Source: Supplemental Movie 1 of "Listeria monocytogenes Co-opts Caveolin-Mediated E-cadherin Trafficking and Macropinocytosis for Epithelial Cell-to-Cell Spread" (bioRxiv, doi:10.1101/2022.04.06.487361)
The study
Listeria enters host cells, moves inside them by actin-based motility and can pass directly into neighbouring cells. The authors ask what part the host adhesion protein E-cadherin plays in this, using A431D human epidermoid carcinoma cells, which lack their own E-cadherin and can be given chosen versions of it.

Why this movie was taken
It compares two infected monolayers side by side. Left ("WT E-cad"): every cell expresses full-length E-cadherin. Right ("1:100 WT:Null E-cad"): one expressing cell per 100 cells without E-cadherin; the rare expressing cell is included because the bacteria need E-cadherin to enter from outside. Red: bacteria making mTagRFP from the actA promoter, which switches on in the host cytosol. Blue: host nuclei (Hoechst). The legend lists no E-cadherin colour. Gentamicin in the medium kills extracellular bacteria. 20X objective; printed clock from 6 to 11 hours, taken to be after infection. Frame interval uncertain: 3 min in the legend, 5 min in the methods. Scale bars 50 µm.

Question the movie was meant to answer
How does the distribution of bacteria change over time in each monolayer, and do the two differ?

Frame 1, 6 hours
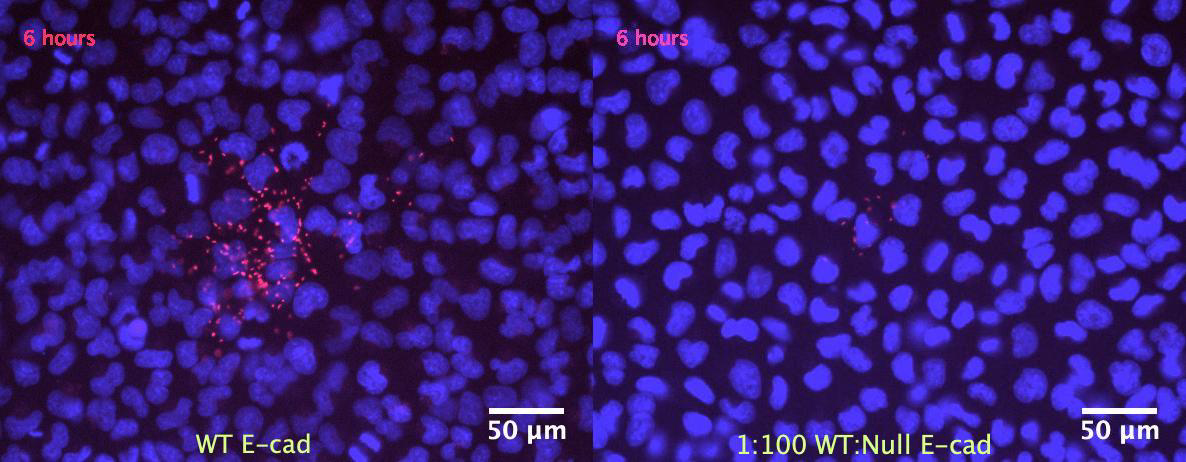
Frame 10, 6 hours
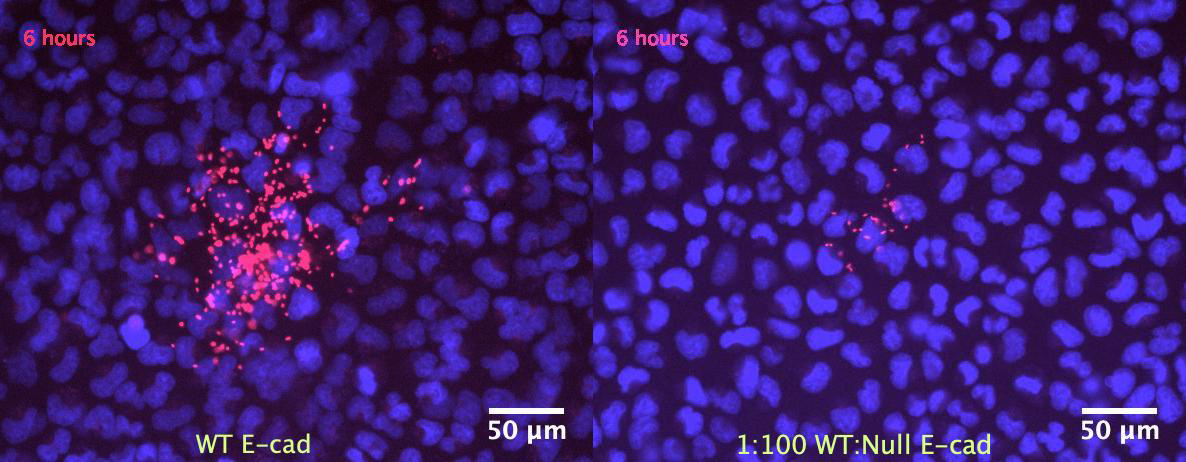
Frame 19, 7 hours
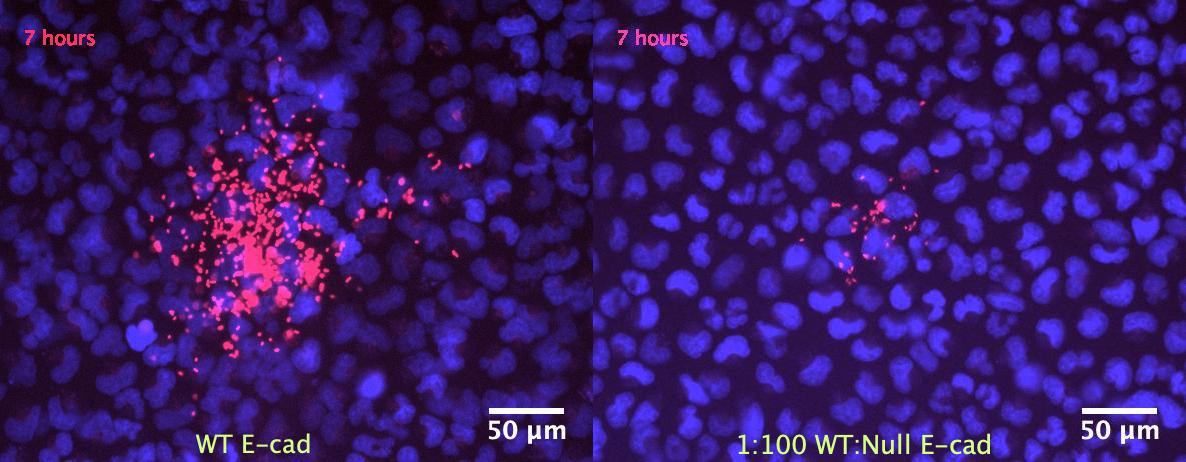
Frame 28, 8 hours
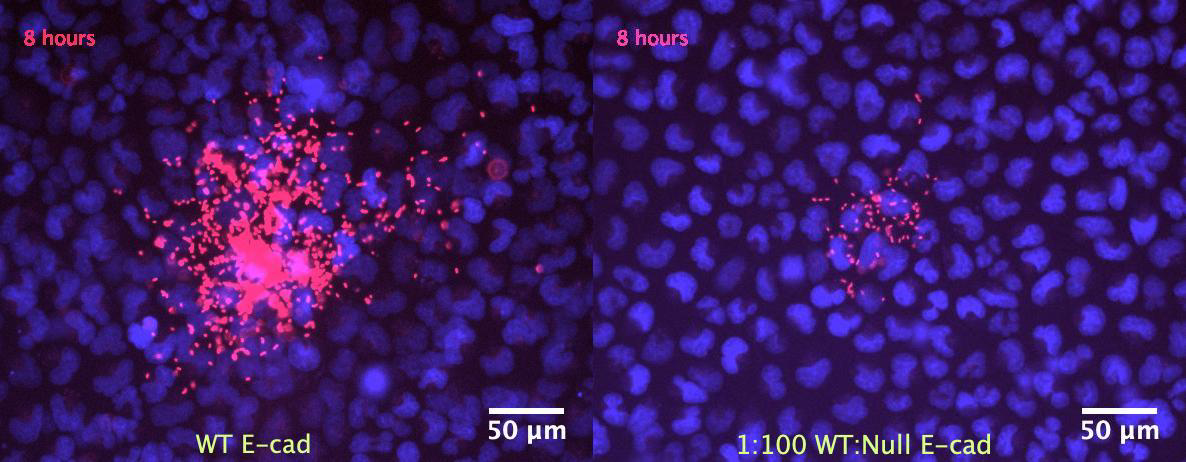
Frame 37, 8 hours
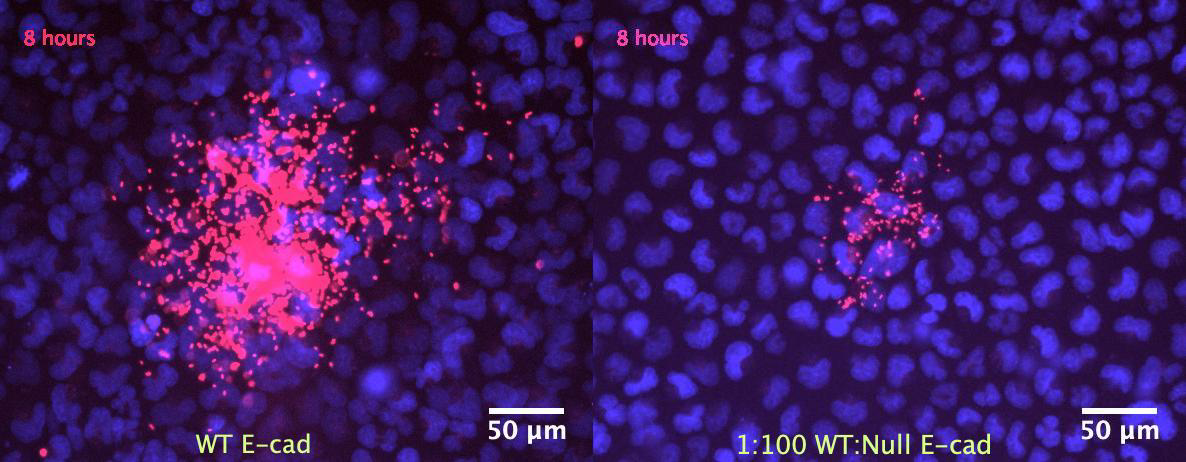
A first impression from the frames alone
Field-wide conversion of host nuclei from oval to notched or kidney-shaped within the first hour, then a plateau. Seen: at frame 1 most mixed-monolayer nuclei are smooth ovals. By about frames 8-14 many carry a deep single notch, and the notched state then persists. The change is not graded with distance from the small focus, so direct infection of each cell is unlikely. Individual bacteria also brighten during the first few frames, so both changes may follow transfer to the microscope. Known: a single notch can reflect perinuclear actin, centrosome position or altered nuclear tension. Inference: candidates are a shared mechanical or thermal response, Hoechst or light stress, a response of E-cadherin-null cells with weak junctions, or a secreted bacterial or host signal. Fading Hoechst and a focal-plane change could exaggerate the notches.

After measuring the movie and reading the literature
Some host nuclei gradually dent during live imaging
Over the first two to three hours of filming, a minority of human cell nuclei in two infected cell sheets, some far from any visible bacteria, became less smoothly oval and sometimes notched; the cause is untested, but the dyeing, washing and lighting schedule is a likelier explanation than the infection.

The cause of this nuclear change is untested here: there is no uninfected field, no undyed field and nothing filmed before the first frame. What can be checked is whether nuclei change shape, and a minority do.

In the mixed monolayer I followed 81 of 163 nuclei without a break for 100 minutes. Thirty-one became clearly less convex and two more so; deep notches rose from 4 to 13 nuclei. More than 115 µm from the bacteria, 18 of 47 became less convex and two more so, but deep notches rose only from 4 to 6, so a gain of deep notches far away is not established in these tracks. Counting all outlined nuclei, the deeply notched share rises from about 5% to 14% at one hour, 24% at two and 32% at four, with a plateau in convexity after two to three hours. Some notches were present from the start. 'Field-wide conversion within the first hour' is therefore too strong.

The obvious artefacts reduce the effect without removing it. Many early nuclei are saturated, yet imposing equal saturation leaves most of the rise, and unsaturated nuclei show it too. Edges in the mixed field soften over time, and a nucleus's change in sharpness does not predict its change in shape. Notches share no direction. A focal shift exposing dimples cannot be excluded without z-stacks.

Lack of E-cadherin is not required: in the all-expressing field 18 of 38 tracked nuclei became less convex and four more so. That evidence is weaker, because most crowded nuclei could not be tracked and there is a borderline link with sharpening. Early change does not depend on distance from the bacteria, although few near nuclei were tracked; the later excess near the focus may be bacterial signal in the blue channel.

My preferred inference is a response to preparation: Hoechst, three washes, return to serum and imaging every five minutes. A fixed 1:100 monolayer at 12 hours shows mostly smooth nuclei, as does the supplementary fixed image, but both were judged by eye. Light and dye cannot be separated from serum, washing or temperature, and ordinary monolayer rearrangement or a secreted signal remain possible.

The paper's passages and main figures do not mention nuclear shape. The nearest paper I opened describes dynamic nuclear wrinkles in epithelial cells; another covers Hoechst and light toxicity. I found no report of this exact case, but its value is mainly a caution to include undyed and uninfected controls.

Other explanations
1. Ordinary rearrangement of a confluent monolayer with time (about 18%). For: nuclei move and notching continues past 1 h. Against: smooth nuclei in the 12 h fixed 1:100 image, by eye. Not testable without pre-filming frames.
2. Display or optical effect, including a z-shift exposing dimples on one nuclear face (about 12%). For: strong saturation at frame 1; saturation matching and blur shrink the effect (31% to 28%, with blur 17%, at frame 51); WT nuclei sharpened with a borderline correlation. Against: softening edges and no correlation in the mixed field, unsaturated subset, random directions, green-channel repeat.
3. Secreted bacterial or host signal (about 8%). For: no uninfected field; a well-mixed signal would show no gradient. Against: no early dependence on distance, although few near nuclei were tracked.
4. Response specific to E-cadherin-null cells (about 2%). Against: same direction in 18 of 38 tracked WT nuclei.
5. Direct infection of each cell (<1%): changed nuclei lie far from visible bacteria.

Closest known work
Nearest opened: PMC13650492 (passages read), nuclear wrinkles in epithelial cells. Same: envelope indentation following cell geometry, dynamic in live imaging, without infection; induced by actin disruption or acute rounding, not by microtubule inhibition. Different: fine inward folds in MCF10A and RPE1. Left as new: only that a minority of A431D nuclei lose convexity over 2-3 h in a dyed, infected live culture.
PMC11468280 (passages read): Hoechst live imaging; 57 nM reduces proliferation and light can be phototoxic. Same: dye and time-lapse. Different: proliferation and signalling, not notching.
PMC5962532 (abstract only): SiR-Hoechst causes DNA-damage responses and G2 arrest; different dye.
PMC516025 (abstract only): cytoskeletal effects on lobulation in HL-60 cells; different cell type.
PMC8019731 (abstract only): H. pylori drives microtubule- and dynein-dependent neutrophil nuclear segmentation; phagocytes, not epithelium.
The Listeria and bystander search gave no match.

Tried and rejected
- Saturation as full cause: rejected by clip matching, heavy clipping of every frame and an unsaturated subset, though it shrinks the effect.
- Sharpening focus as cause: rejected for the mixed field; not cleanly rejected for WT (rho -0.28, p = 0.08).
- Threshold choice: decline present at 0.4, 0.5 and 0.65 of peak.
- Shared optical direction: none.
- Early distance gradient: none, with few near nuclei; late near-focus excess set aside as probable bacterial bleed into blue.
- Notch versus motion: dropped, since shallow concavities show the same bias.
- WT population percentages: not relied on, because outlines merge crowded nuclei; tracks used instead.
- Track selection: half of mixed nuclei and four-fifths of WT nuclei were lost; kept and lost nuclei started alike (0.945 against 0.941; 0.927 against 0.920), but linking on stable area may lose the most deformed nuclei.
- Brightening bacteria in early frames: present in both fields; growth, reporter build-up and focus cannot be separated.

